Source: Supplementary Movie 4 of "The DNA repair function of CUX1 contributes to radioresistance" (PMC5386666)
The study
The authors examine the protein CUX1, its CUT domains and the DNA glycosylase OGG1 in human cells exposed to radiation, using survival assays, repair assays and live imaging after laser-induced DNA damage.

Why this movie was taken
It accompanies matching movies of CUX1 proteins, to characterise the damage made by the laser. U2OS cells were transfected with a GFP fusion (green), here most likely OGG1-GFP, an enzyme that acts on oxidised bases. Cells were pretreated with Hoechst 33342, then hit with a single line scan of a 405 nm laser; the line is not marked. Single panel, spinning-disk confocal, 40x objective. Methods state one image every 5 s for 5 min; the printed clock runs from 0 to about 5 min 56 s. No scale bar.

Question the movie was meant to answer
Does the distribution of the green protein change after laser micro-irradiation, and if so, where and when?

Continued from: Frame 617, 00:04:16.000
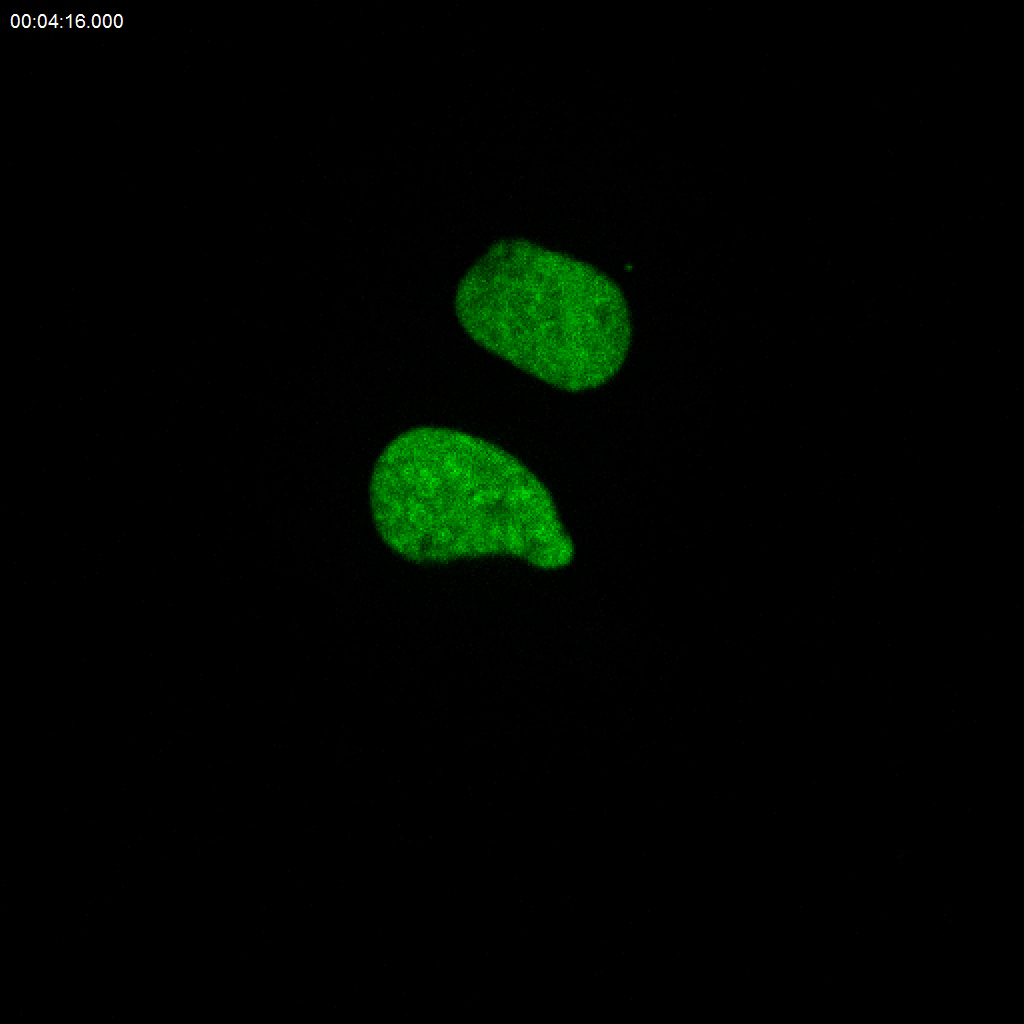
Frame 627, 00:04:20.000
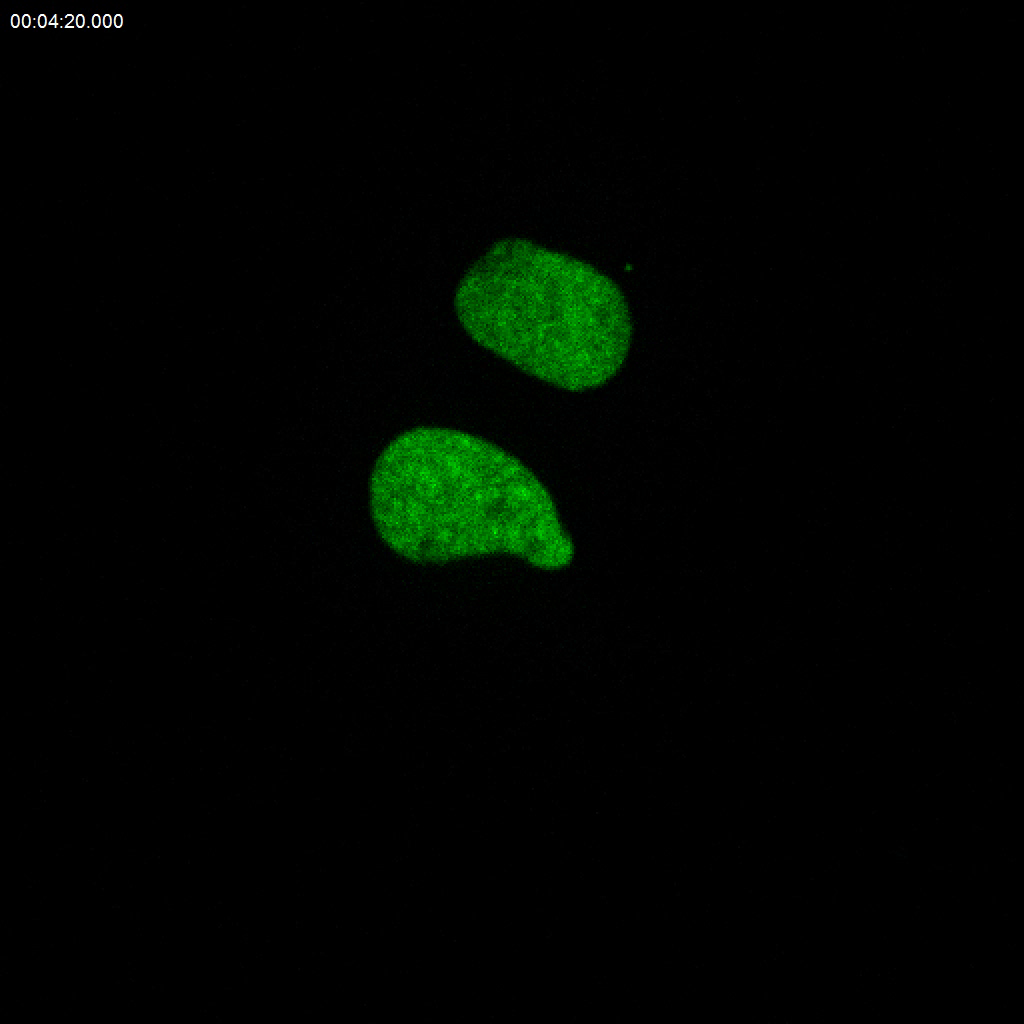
The rounder nucleus shows no resolvable change in how it distributes the fusion protein over these 4 s. A faint, soft excess remains where the damaged chromatin lies, about 250 s after the stripe formed, slightly less continuous than at 256 s but within the usual variation between frames. The residue therefore did not vanish straight after its reappearance, which fits slow release with some binding still left, though uneven chromatin and Hoechst photoproduct could also contribute.

The teardrop nucleus still has no track. Its dark pocket toward the tapering end stays in place, as expected for a nucleolus or compact chromatin that holds less protein, while the bright spot on the pocket's inner side at 256 s has faded. Such fine mottling is too changeable to read as binding at lesions. The cytoplasmic particle is almost stationary, so it still looks confined or tethered.

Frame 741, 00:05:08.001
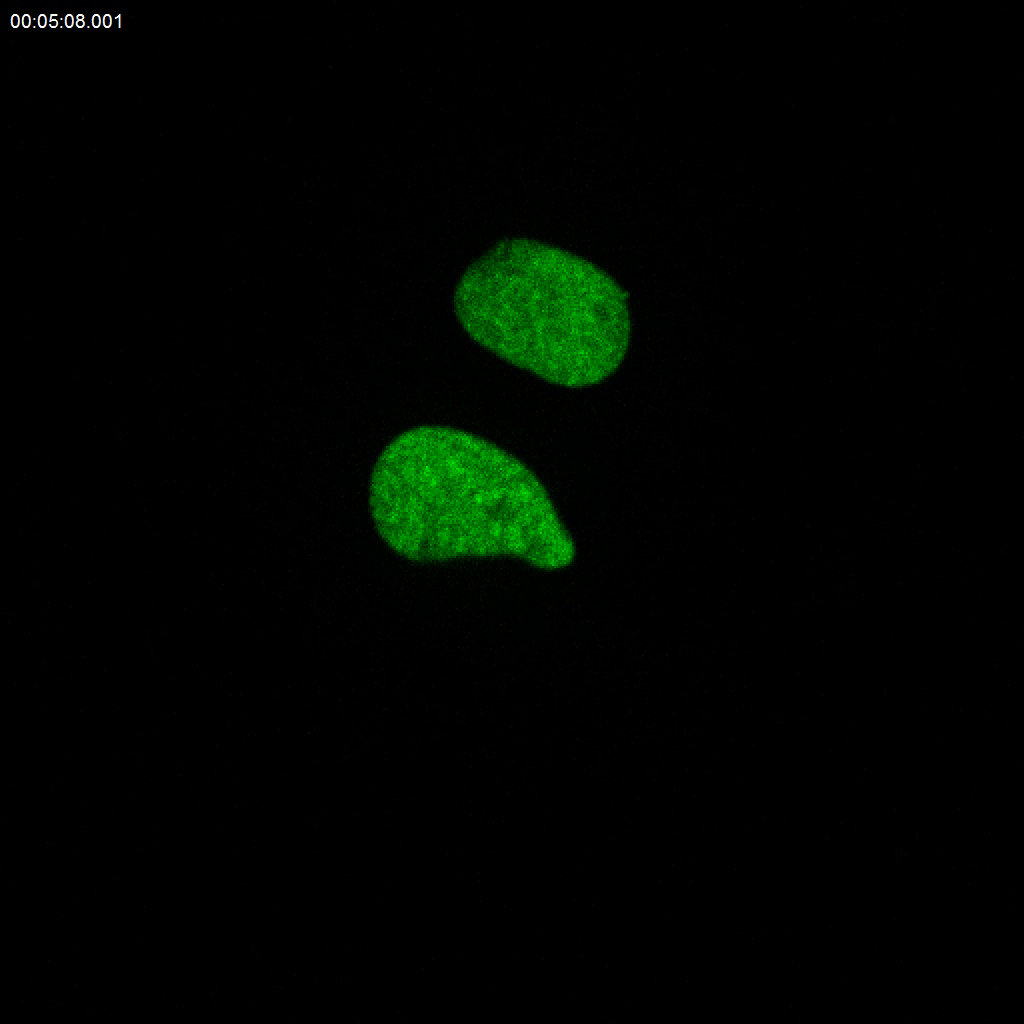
The rounder nucleus now spreads the fusion protein almost evenly, so little of it can still be held specifically on the damaged chromatin, nearly five minutes after the stripe formed. A faint soft excess stays in the original place at about 12 to 17% above the flanks; by eye it is still traceable at 296 s but barely separable from the mottling at 308 s. The decline seen over the preceding minutes has therefore nearly levelled off. If this is OGG1, a small set of slowly processed or less accessible lesions could hold the remainder, but uneven chromatin or photoproduct could too, so neither completed repair nor an exact endpoint of binding can be read from it.

The rounder nucleus also draws in its rim facing the teardrop nucleus slightly, a small change of shape that may bring different chromatin into the optical section. The teardrop nucleus keeps its coarse mottling and dark pocket, with no track.

The cytoplasmic particle stays clear of the rounder nucleus until 276 s, starts moving inward by 280 s, lies against its rim by 284 s and remains near it as a small bump at 308 s. That jump argues against fixed tethering; intermittent transport along the cytoskeleton is plausible, and entry into the nucleus is not shown.

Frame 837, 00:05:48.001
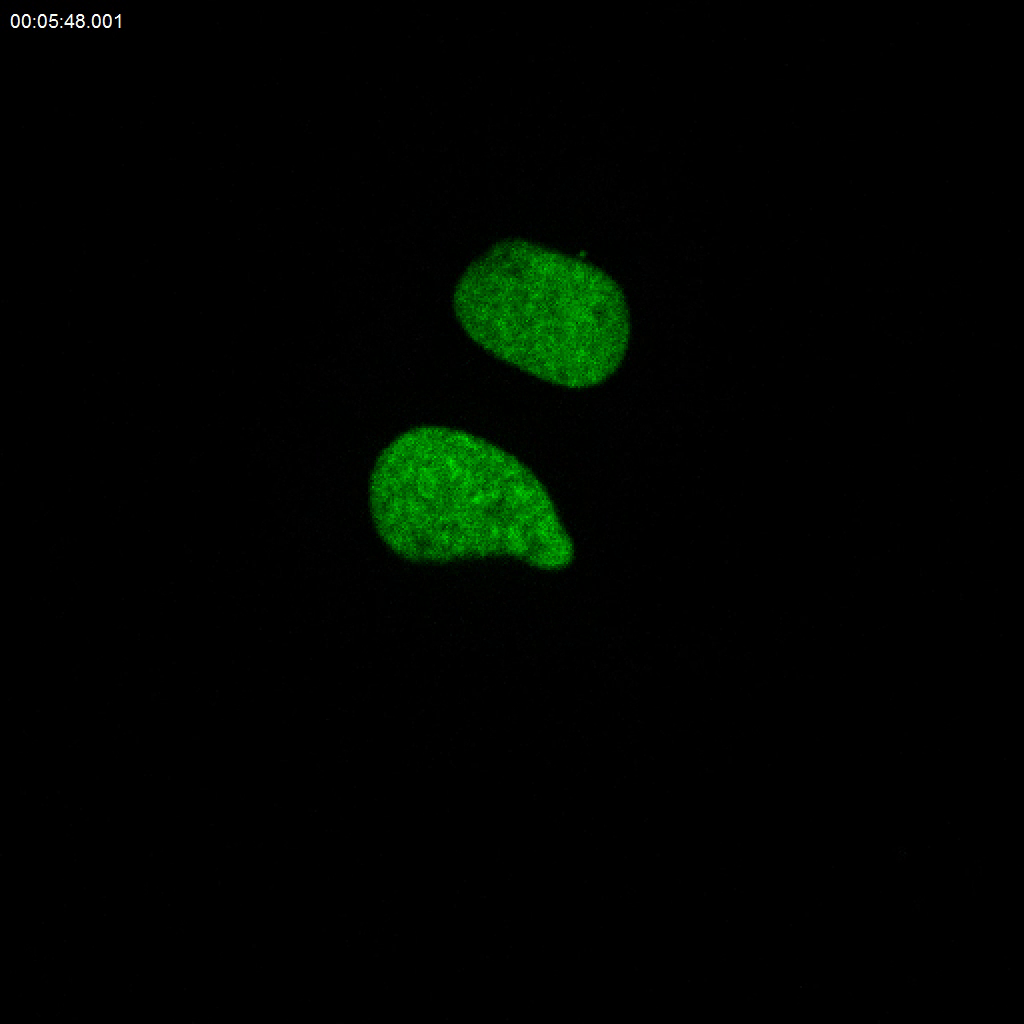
The rounder nucleus keeps at most a weak excess of the fusion protein on its damaged chromatin, more than five and a half minutes after the stripe formed. The soft band is traceable again at 320 and 328 s, then by 348 s is little more than a shoulder against the dimmer part of the nucleus. Its excess stays mostly between 12 and 17%, with the low values near 10% at the end, so there is no distinct release step. A few remaining binding sites fit this, but uneven chromatin or Hoechst photoproduct could give the same faint residue, so no endpoint of binding can be set.

The teardrop nucleus keeps its mottling and dark pocket, without a track.

The cytoplasmic particle leaves its place on the rounder nucleus's rim after 320 s, follows the nuclear edge for about a third of the nucleus's length by 340 s, then stalls just outside it. This stop-and-go run around the nucleus supports a vesicle carried by motors, probably on microtubules, and argues against entry into the nucleus.

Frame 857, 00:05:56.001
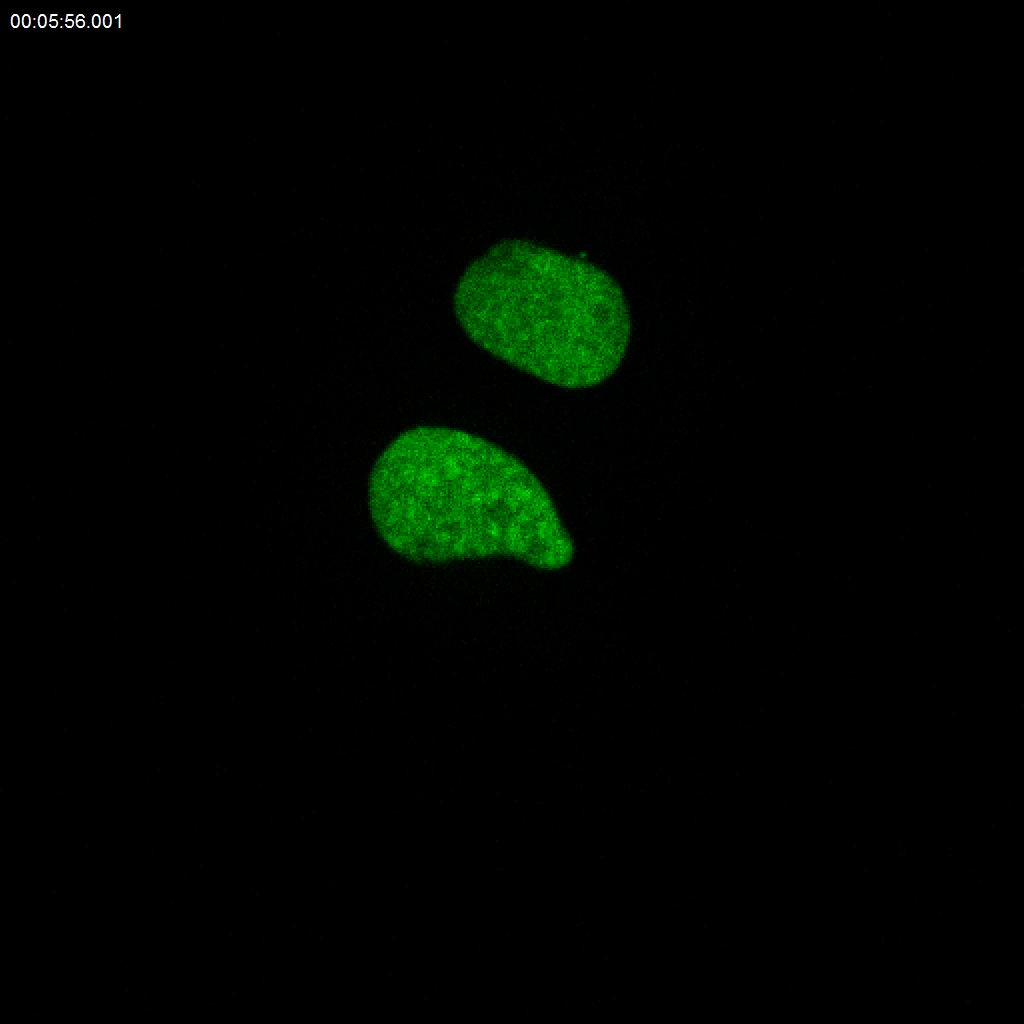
The rounder nucleus ends the recording with its fusion protein close to evenly spread, and these last 8 s bring no resolvable capture or release. About 345 s after the stripe formed, at most a soft shoulder remains, roughly 10% above the flanks, and uneven chromatin or nuclear thickness could account for it.

Over the whole movie, the protein concentrated on damaged chromatin between 8 and 12 s and reached its peak contrast by about 20 s. The bound zone went on widening to nearly twice its first width and was fullest at about 40 to 48 s. The excess then fell to half of its peak by about 160 s and nearly levelled off after about 220 s. That pattern fits rapid capture of a mobile pool, spreading of damaged chromatin, and then gradual loss of available binding sites. If this is OGG1, it supports laser-made lesions that the enzyme recognises, but shows neither the lesion type nor completed repair.

The teardrop nucleus, whose track peaked by 16 s and sank into the mottling over the next two minutes or so, keeps its mottling and dark pocket. The cytoplasmic particle stays stalled beside the rounder nucleus, as in a pause between transport runs.

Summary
Two living U2OS nuclei carry a mobile GFP fusion, probably OGG1-GFP, which binds oxidised guanine and cuts it out. At 0 s the protein is spread through both nuclei. Between 8 and 12 s it concentrates in a sharp stripe across the rounder nucleus and a fainter diagonal track across the teardrop nucleus. This is too fast for synthesis, so existing molecules were probably captured on laser-damaged chromatin as they diffused past.

The rounder nucleus's stripe peaks by about 20 s at some 45% above its flanks, keeps widening to nearly twice its first width, and holds most protein at about 40–48 s. It then fades slowly, to about 35% at 72 s, half of its peak near 160 s and about 14% by 236–256 s, and changes little afterwards. The teardrop nucleus's track peaks at about 27% by 16 s, spreads faster, and is down to about 10% by 72–90 s, sinking into the mottling over the next minute. Early fading is partly spreading; later fading is mostly net loss from the damaged chromatin. Both nuclei brighten and dim together by several per cent, reversibly, so focus or illumination explains much of that, with little net bleaching. Excision and completed repair are not shown.

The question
The movie mostly answers the question. The protein's distribution does change: the 12 s frame, compared with those at 0 and 8 s, shows a new narrow track in each nucleus. The stripe is strongest at 20–48 s in the rounder nucleus, persists as a soft band at 72 and 156 s, and has nearly evened out by 356 s.

The onset is clear, but the endpoint is not, because shifting chromatin mottling produces differences as large as the residue left after about 210 s. The unmarked laser lines and inferred protein identity keep the cause uncertain. Hoechst photoproduct may add to the first sharp line, but a stable photoproduct would not gain, widen and then fade as these tracks do. The movie cannot identify the lesion or show repair.

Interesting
1. Both tracks nearly double in width or more within about 40 s. Damaged chromatin may expand through PARP1 activity, or protein may rebind on flanking DNA. The widening is certain, its cause is not. The companion movie of Ku, a protein that binds DNA ends, shows a band that also roughly doubles in width, which favours expansion. Filming photoactivatable histone H2B, with and without a PARP inhibitor, would test this.

2. The protein arrives and leaves faster than in most of the companion movies. It reaches about four fifths of its peak contrast in the first frame after damage and has lost half by about 160 s. The p200 CUX1 and Ku bands instead build up over most of a minute and stay strong for nearly five. A small, quickly searching enzyme with short-lived binding sites would behave this way. The timing is measured, but the reason is a guess, and one other companion band also fades. Repeating this with an OGG1 inhibitor or a catalytically dead OGG1 would separate lesion removal from simple dissociation.

3. The teardrop nucleus, brighter from the start, has the weaker track and loses it sooner. Excess free protein may mask binding, or that nucleus may have received less damage. With two nuclei the cause is a guess. Many cells could be compared by expression level, Hoechst content and γH2AX, with a GFP-only control.

4. A cytoplasmic particle sits nearly still for two minutes, steps toward the rounder nucleus at about 124 s, reaches its rim by 284 s, then runs along the edge and stalls by 340 s. It is probably a vesicle or lysosome moved by motors. The movement is certain, the identity is not, and a link to damage is unsupported. LysoTracker, nocodazole and unirradiated cells would test this.

